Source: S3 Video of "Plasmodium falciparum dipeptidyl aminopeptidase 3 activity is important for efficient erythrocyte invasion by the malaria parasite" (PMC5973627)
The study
The authors tag, conditionally remove and chemically inhibit dipeptidyl aminopeptidase 3 (DPAP3), a cysteine protease of Plasmodium falciparum, in cultured human red blood cells, and ask where it is and what it does in the blood-stage cycle.

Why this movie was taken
It is one of three replicate films made to follow DPAP3 around parasite egress. Synchronized, Percoll-enriched schizonts were held for hours with compound 2 (C2), a reversible inhibitor of the parasite kinase PKG, then washed into C2-free medium and filmed live. The line is probably E7ctr (a control line with DPAP3 fused to mCherry), as stated for S1 Video; this caption only says "as described for S1 Video". Left: DIC. Right: mCherry (red), reporting DPAP3-mCherry; hemozoin autofluorescence also adds some signal. For S1 Video, DIC was taken every 5 s and mCherry every 25 s, starting 6 min after washout. No clock is printed, and the time between the file's 31 frames is not stated. Wide-field, 100x objective. Scale bar 10 µm.

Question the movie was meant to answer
Does the DPAP3-mCherry signal of individual schizonts change during filming, and if so, when relative to changes seen in DIC?

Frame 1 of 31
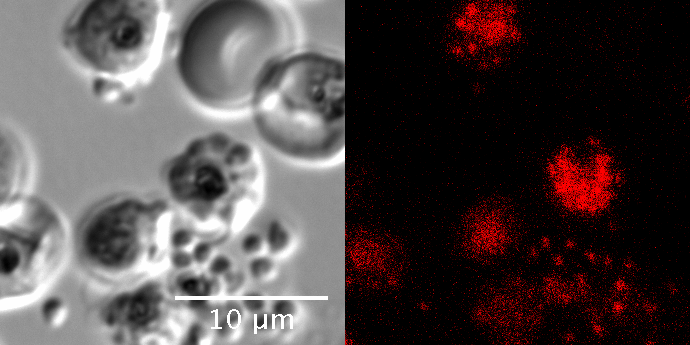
The system is a culture of *Plasmodium falciparum* schizonts, each a red cell packed with daughter merozoites around a hemozoin-filled residual body. The merozoites sit inside two barriers, the parasitophorous vacuole membrane and the red cell membrane. In earlier work, PKG activity triggers release of the protease SUB1, and the two membranes then break in turn, vacuole first. C2 holds schizonts just before this step, and after washout most egress within about 10–20 min [PMC8167364]. The film asks whether DPAP3-mCherry leaves a schizont before, during or after its membranes open.

The population is already out of step. The central schizont is still clustered, its merozoites bulging around dark hemozoin, and it carries the strongest DPAP3-mCherry signal. The schizont below it keeps a compact parasite mass inside a visible cell outline, with a weaker, single diffuse core of signal. Lower expression, focus or earlier loss could explain that, and so could pigment: in DPAP3 knock-out schizonts filmed for the same study, most cells show just one compact spot about 2 µm wide, as expected for hemozoin autofluorescence. Beside them, free merozoites lie near a hemozoin-bearing residual body, so at least one cell has probably egressed already, and faint puncta there suggest that some tagged protein stays with merozoites. The uninfected red cell is dark in mCherry. The pigment of the hemozoin-containing cell touching it probably falls just outside the mCherry view, because the two channels are offset, so that cell cannot show how bright pigment is.

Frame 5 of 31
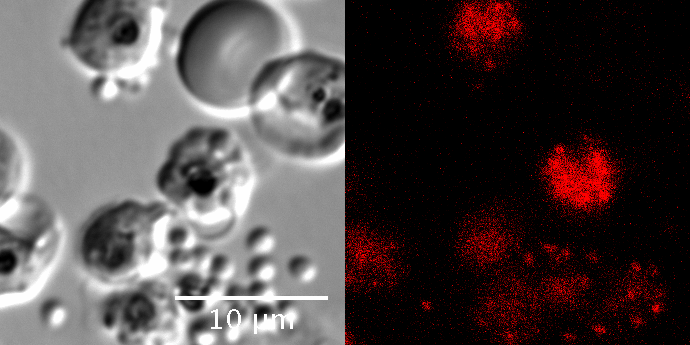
The central schizont is still held before egress: its merozoites stay packed around the hemozoin within an unbroken outline, and it keeps its strong DPAP3-mCherry signal. Its altered internal contrast looks like a focus shift rather than rupture, because the uninfected red cell sharpens over the same frames. The upper schizont also keeps its signal.

The schizont below the central one behaves differently. Its mCherry core is about 30% dimmer and more diffuse in the exposure of frame 2, while the cell stays compact and sheds no merozoites. General bleaching does not explain this, since the central and upper schizonts brighten slightly in the same exposure. The cell's doubled outline shows that it lies out of the focal plane, so a small tilt or height change is the simplest reading; leakage from an opened vacuole is possible but nothing else supports it. That single exposure is held through frame 5, so it cannot show whether the dimming lasts, and part of this core may be pigment rather than DPAP3.

Freed merozoites keep shifting and regrouping, probably mostly by Brownian motion and flow, and none visibly invades the uninfected red cell.

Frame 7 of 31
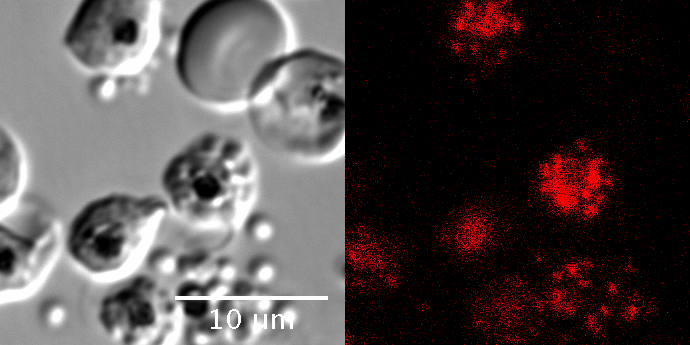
The schizonts are still intact, and the central one may be moving closer to egress. Its merozoites stand out a little more around the hemozoin, and a thin, faint membrane bulges further from its side. In other work, merozoites become suddenly more visible when the vacuole membrane breaks [PMC8167364], so this could be an approach to that step. The upper schizont and uninfected red cell sharpen at the same time, however, so much of the gain is focus. No merozoite has left.

DPAP3-mCherry in this cell turns from a smooth mass into granules and falls by about 18%. The upper schizont falls by about 17% in the same exposure, and it and the freed merozoites become more punctate, which points to sharper focus or shared dimming rather than a release event in one cell. The mCherry image is unchanged at frame 6, so it cannot time the DIC change seen there.

The schizont below regains a compact mCherry core as its hemozoin sharpens, so defocus explains its earlier dimming better than leakage.

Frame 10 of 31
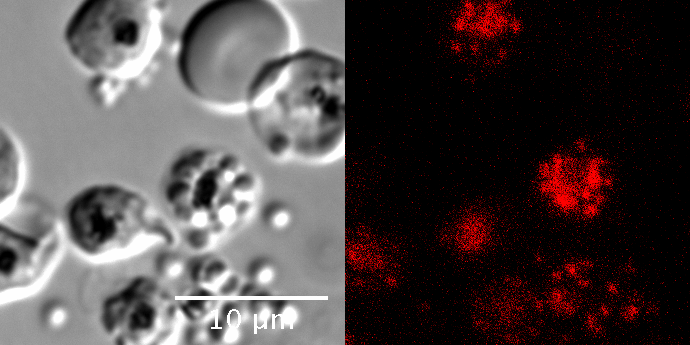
The central schizont has probably entered the last stage before egress, and it does so abruptly. Between frames 7 and 8 its merozoites become distinct bodies around the hemozoin and the cell outline rounds: their contrast jumps by about a third, while the upper schizont and uninfected red cell hold the same sharpness. It then stays at that level to frame 10, as the hemozoin turns or rearranges into an elongated mass. A general focus shift cannot explain so local a step, though rotation of this cell could contribute. In other work, a sudden rise in merozoite visibility and motility marks vacuole membrane rupture while the red cell membrane still holds [PMC8167364], and that fits here. The thin bulging membrane is lost in the same step, either collapsing, being filled by the spreading merozoites, or leaving focus. No merozoite clearly disperses.

DPAP3-mCherry cannot yet show whether the protein leaves with this step, because the exposure shown throughout was first displayed at frame 7, before it.

The neighbouring schizont stays intact. Its drawn-out tip bends late, suggesting a flexible membrane extension. A merozoite-sized body sharpens into view at the edge of the hemozoin-containing red cell, probably a free merozoite that drifted there; contact alone does not show invasion.

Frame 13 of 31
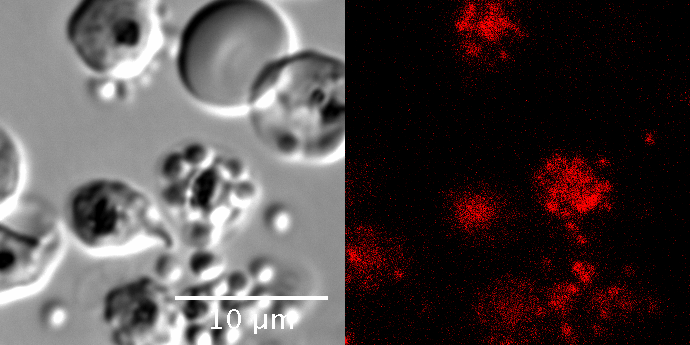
The central schizont's merozoites stay loosened but are probably still confined. By frame 13 they form a separate ring around the hemozoin with no clear loss of members. A short chain of bodies now runs from the edge of the cell to the freed merozoites, but a merozoite remains at that edge through frame 13, so the chain is more simply made of earlier-freed merozoites drifting into the gap than of parasites leaving. A small opening on that side cannot be excluded.

The new DPAP3-mCherry exposure, repeated in frames 12 and 13, is the first since the merozoites loosened. It keeps a strong signal over the central cell, down about 11% against 4% in the upper schizont, a difference too small to separate from focus. DPAP3-mCherry therefore has not been lost wholesale with the loosening, though a minor soluble fraction could have gone. Puncta along the chain, and one matching the merozoite at the hemozoin-containing red cell once the channel offset is allowed for, suggest that free merozoites retain some. In other work DPAP3 is punctate and apical, probably in vesicles near the rhoptries and micronemes, and persists in free merozoites [PMC5839547].

The neighbouring and upper schizonts stay intact and keep their signal.

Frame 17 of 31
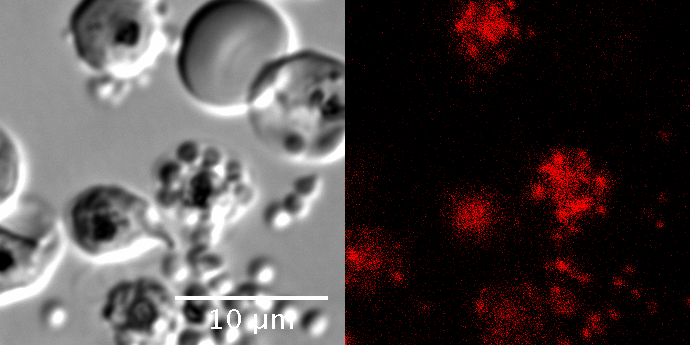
The central schizont has stalled in a loosened state rather than going on to scatter its merozoites. The ring around the hemozoin persists with no clear loss of members, while merozoites between it and the freed group only turn and regroup. In the replicate films, red cell rupture disperses merozoites within a frame or two, so a still-closed membrane is the better explanation; a torn membrane with adhesion holding the parasites remains possible, and the DIC contrast cannot decide.

The mCherry image changes only at frame 17. DPAP3-mCherry in the central cell becomes clumpier, with small gaps, but its total is within a few per cent of the frame 12 exposure, so the loosened merozoites have not lost it abruptly. Focus or movement may explain the texture.

A pair of free merozoites drifts in and lines up with a third by frame 17. Faint puncta approximately match them, again suggesting some retention after egress. The punctum near the merozoite touching the hemozoin-containing cell fades, probably from focus. The neighbouring and upper schizonts remain intact and labelled.

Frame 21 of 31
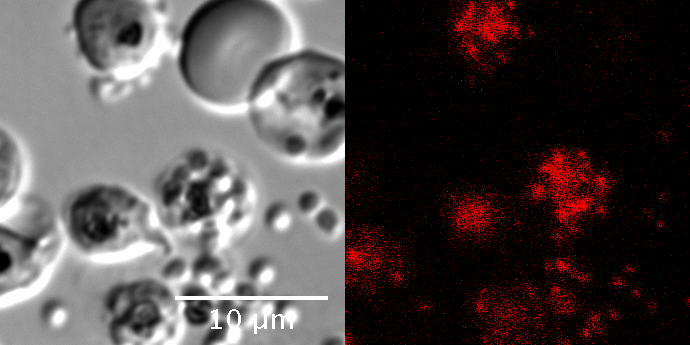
The central schizont remains stalled: its merozoites are loosened but held around the hemozoin, and none clearly leaves. They jostle in place without spreading, and a smoother, rounder boundary encloses them by frame 21. That would suit a red cell membrane still confining them, but focus also shifts slightly in this frame and the boundary is faint, so adhesion within a torn cell remains possible. The link of bodies toward the freed group persists without visible flow of parasites along it.

Free merozoites show what unconfined ones do. The lined-up trio breaks apart: one stays put, probably settled on the glass, while the other two drift off together, blur as they leave the focal plane, then return. They may be loosely adhered to each other; nothing suggests directed motility or invasion.

The mCherry exposure repeats from frame 17, so it cannot show whether DPAP3-mCherry changed over this interval. The neighbouring and upper schizonts stay intact.

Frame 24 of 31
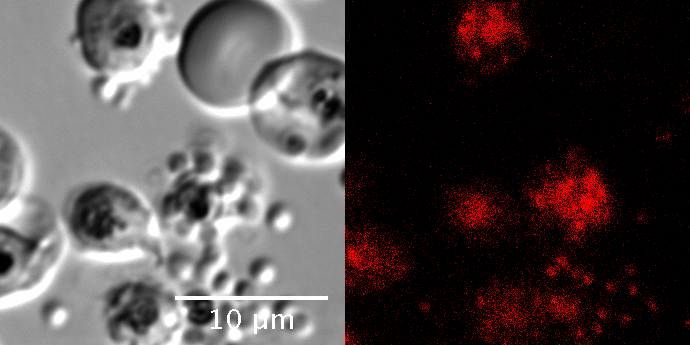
The central schizont probably ruptures its red cell membrane between frames 23 and 24. Until then its merozoites jostle inside a smooth, rounded boundary. In frame 24 that boundary becomes irregular and indented on one side, several merozoites protrude beyond its former edge, and a blurred body appears outside it. The neighbouring cells barely change and stay equally sharp, so focus is a poor explanation. This abrupt opening favours a closed membrane during the stall. Most parasites still cluster around the hemozoin, so dispersal has barely begun, or adhesion is slowing it. A faint curved outline beside the indentation may be collapsing membrane.

DPAP3-mCherry is newly imaged at frame 22, then repeated. In the loosened, still-rounded cell it is as strong as at frame 17, though smoother. The next schizont's core keeps the same width and brightness, so general defocus does not explain the smoothing; jostling merozoites moving to new heights might. The exposure is best matched by the cell's shape at frames 22–23 and so precedes the apparent rupture, which means it cannot show whether DPAP3 leaves with it.

The loose merozoite pair drifts out of view, while the settled one stays put.

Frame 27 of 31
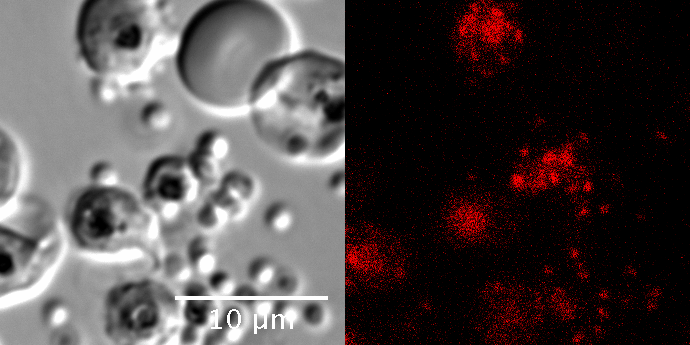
The central schizont completes egress, confirming the rupture suspected at frame 24. By frame 25 its enclosing boundary is gone and its merozoites have abruptly spread apart. After this burst they move more slowly, probably by diffusion and flow: one comes to rest against the neighbouring schizont, others are thrown clear toward the upper schizont and the uninfected red cell, some leaving focus, while several stay in small groups near the compact hemozoin, perhaps held by adhesion. The dark arc beside the pigment could be overlapping merozoites or membrane remnant.

DPAP3-mCherry is newly imaged only at frame 27, the first exposure after rupture. Its broad, strong signal has become a smaller cluster with discrete puncta, some roughly matching freed merozoites, and the total over the area falls by about 37%. The upper schizont, whose own signal is punctate, changes by about 1%, so bleaching is a poor explanation; the neighbouring schizont is also steady, though part of its core may be pigment. A soluble pool may have escaped while another stayed with merozoites, but merozoites lifting out of focus also lower the signal. Since the previous exposure was at frame 22, this loss could have begun shortly before rupture, during it or afterwards.

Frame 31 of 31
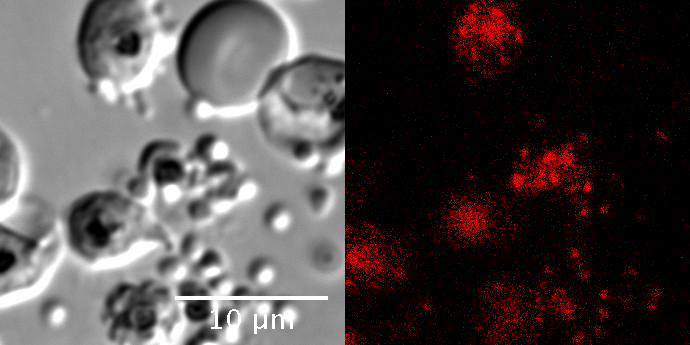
The central schizont's egress is over, and its merozoites now disperse only slowly. Most still cluster near the hemozoin, probably held by adhesion. A dark arc keeps its shape and moves with the pigment, favouring residual membrane over the overlapping merozoites I also considered. The merozoite against the neighbouring schizont lifts away, blurs and disappears, so that contact was transient.

Another merozoite reaches the uninfected red cell by frame 29 and stays at its rim through frame 31. It crossed the gap during frames 27–28, after the burst, so it probably came from this schizont. This fits initial attachment, but no clear indentation or entry shows invasion. The hemozoin-containing cell abruptly shifts and changes contour in frame 31, perhaps by rotation or deformation.

The lowest parasite cluster stays in place. Its lobed outline fluctuates as it has since early in the film, so nothing shows that it is advancing toward egress.

DPAP3-mCherry is still the frame 27 exposure, so these last events cannot be tied to its release. The film supports a signal drop around the central cell's rupture, with some retained in puncta, but not the order of loss and rupture.

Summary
*P. falciparum* merozoites mature inside a parasitophorous vacuole within a red cell, and both membranes must open for release. In other work, PKG triggers this sequence, with the vacuole opening first. After C2 washout, only the central schizont clearly completes egress here. mCherry updates every fifth frame (2, 7, 12, 17, 22, 27). The study's clocked S4 film does the same at 5 s per frame, so 5 s is very likely here too.

The central schizont begins clustered around hemozoin. Its outline rounds and its merozoites abruptly stand apart between frames 7 and 8 (about 30–35 s), probably as the vacuole opens. They then jostle, confined, until about frame 23. The red cell membrane probably ruptures between frames 23 and 24 (about 110–115 s), and merozoites spread abruptly by frame 25. By frame 31 (about 150 s) most remain clustered beside the pigment. One merozoite, probably from this burst, reaches the uninfected red cell by frame 29, but no invasion is visible. The upper and neighbouring schizonts stay intact, and the lowest parasite cluster shows no clear progress.

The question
Partly answered. DPAP3-mCherry stays strong in the central schizont after the merozoites loosen (frames 12, 17 and 22), at most about 10% down relative to the upper schizont. At frame 27, the first exposure after rupture, it has dropped by about 37% to a smaller, punctate cluster. The upper schizont changes by about 1%, so bleaching or general defocus explains the drop poorly. The neighbour is also steady, but its single core may be partly hemozoin. Merozoites leaving focus could account for some of the drop.

The main change therefore falls between exposures 22 and 27, bracketing rupture at frames 23–24. The movie cannot say whether loss came just before, during or after rupture. Replicate S2 is more telling: its schizont loses about 27% in an exposure where it has rounded but not yet ruptured, then most of the rest after rupture, so some loss may begin with vacuole opening. Here any such early loss is too small to separate from focus. It is one egress, and puncta suggest some retention.

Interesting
The central schizont's merozoites stay loosened but confined for about 16 frames (75–80 s), against at most about two frames in the replicate films S1 and S2. This could be the interval between vacuole and red cell rupture, which averaged about 6 min in untreated schizonts elsewhere [PMC11731718]. Moderately sure of confinement, less of vacuole rupture. Test with separate fluorescent vacuole and red cell membrane markers, measuring the interval with and without DPAP3.

After rupture, many merozoites stay near the hemozoin, beside a dark arc that moves with it. Residual membrane or surface adhesion may hold them and limit dispersal. Sure of clustering, unsure of cause. Test with a membrane dye and gentle flow, comparing protease-inhibited cells.

The neighbouring schizont has a drawn-out tip by frame 7 that bends and persists to frame 31, though the cell does not egress. It could be a red cell membrane tether pulled by adhesion, or deformation from handling. Sure the tip exists; its cause is a guess. Test by labelling the red cell membrane, comparing schizonts never exposed to C2, and following tipped cells to egress.

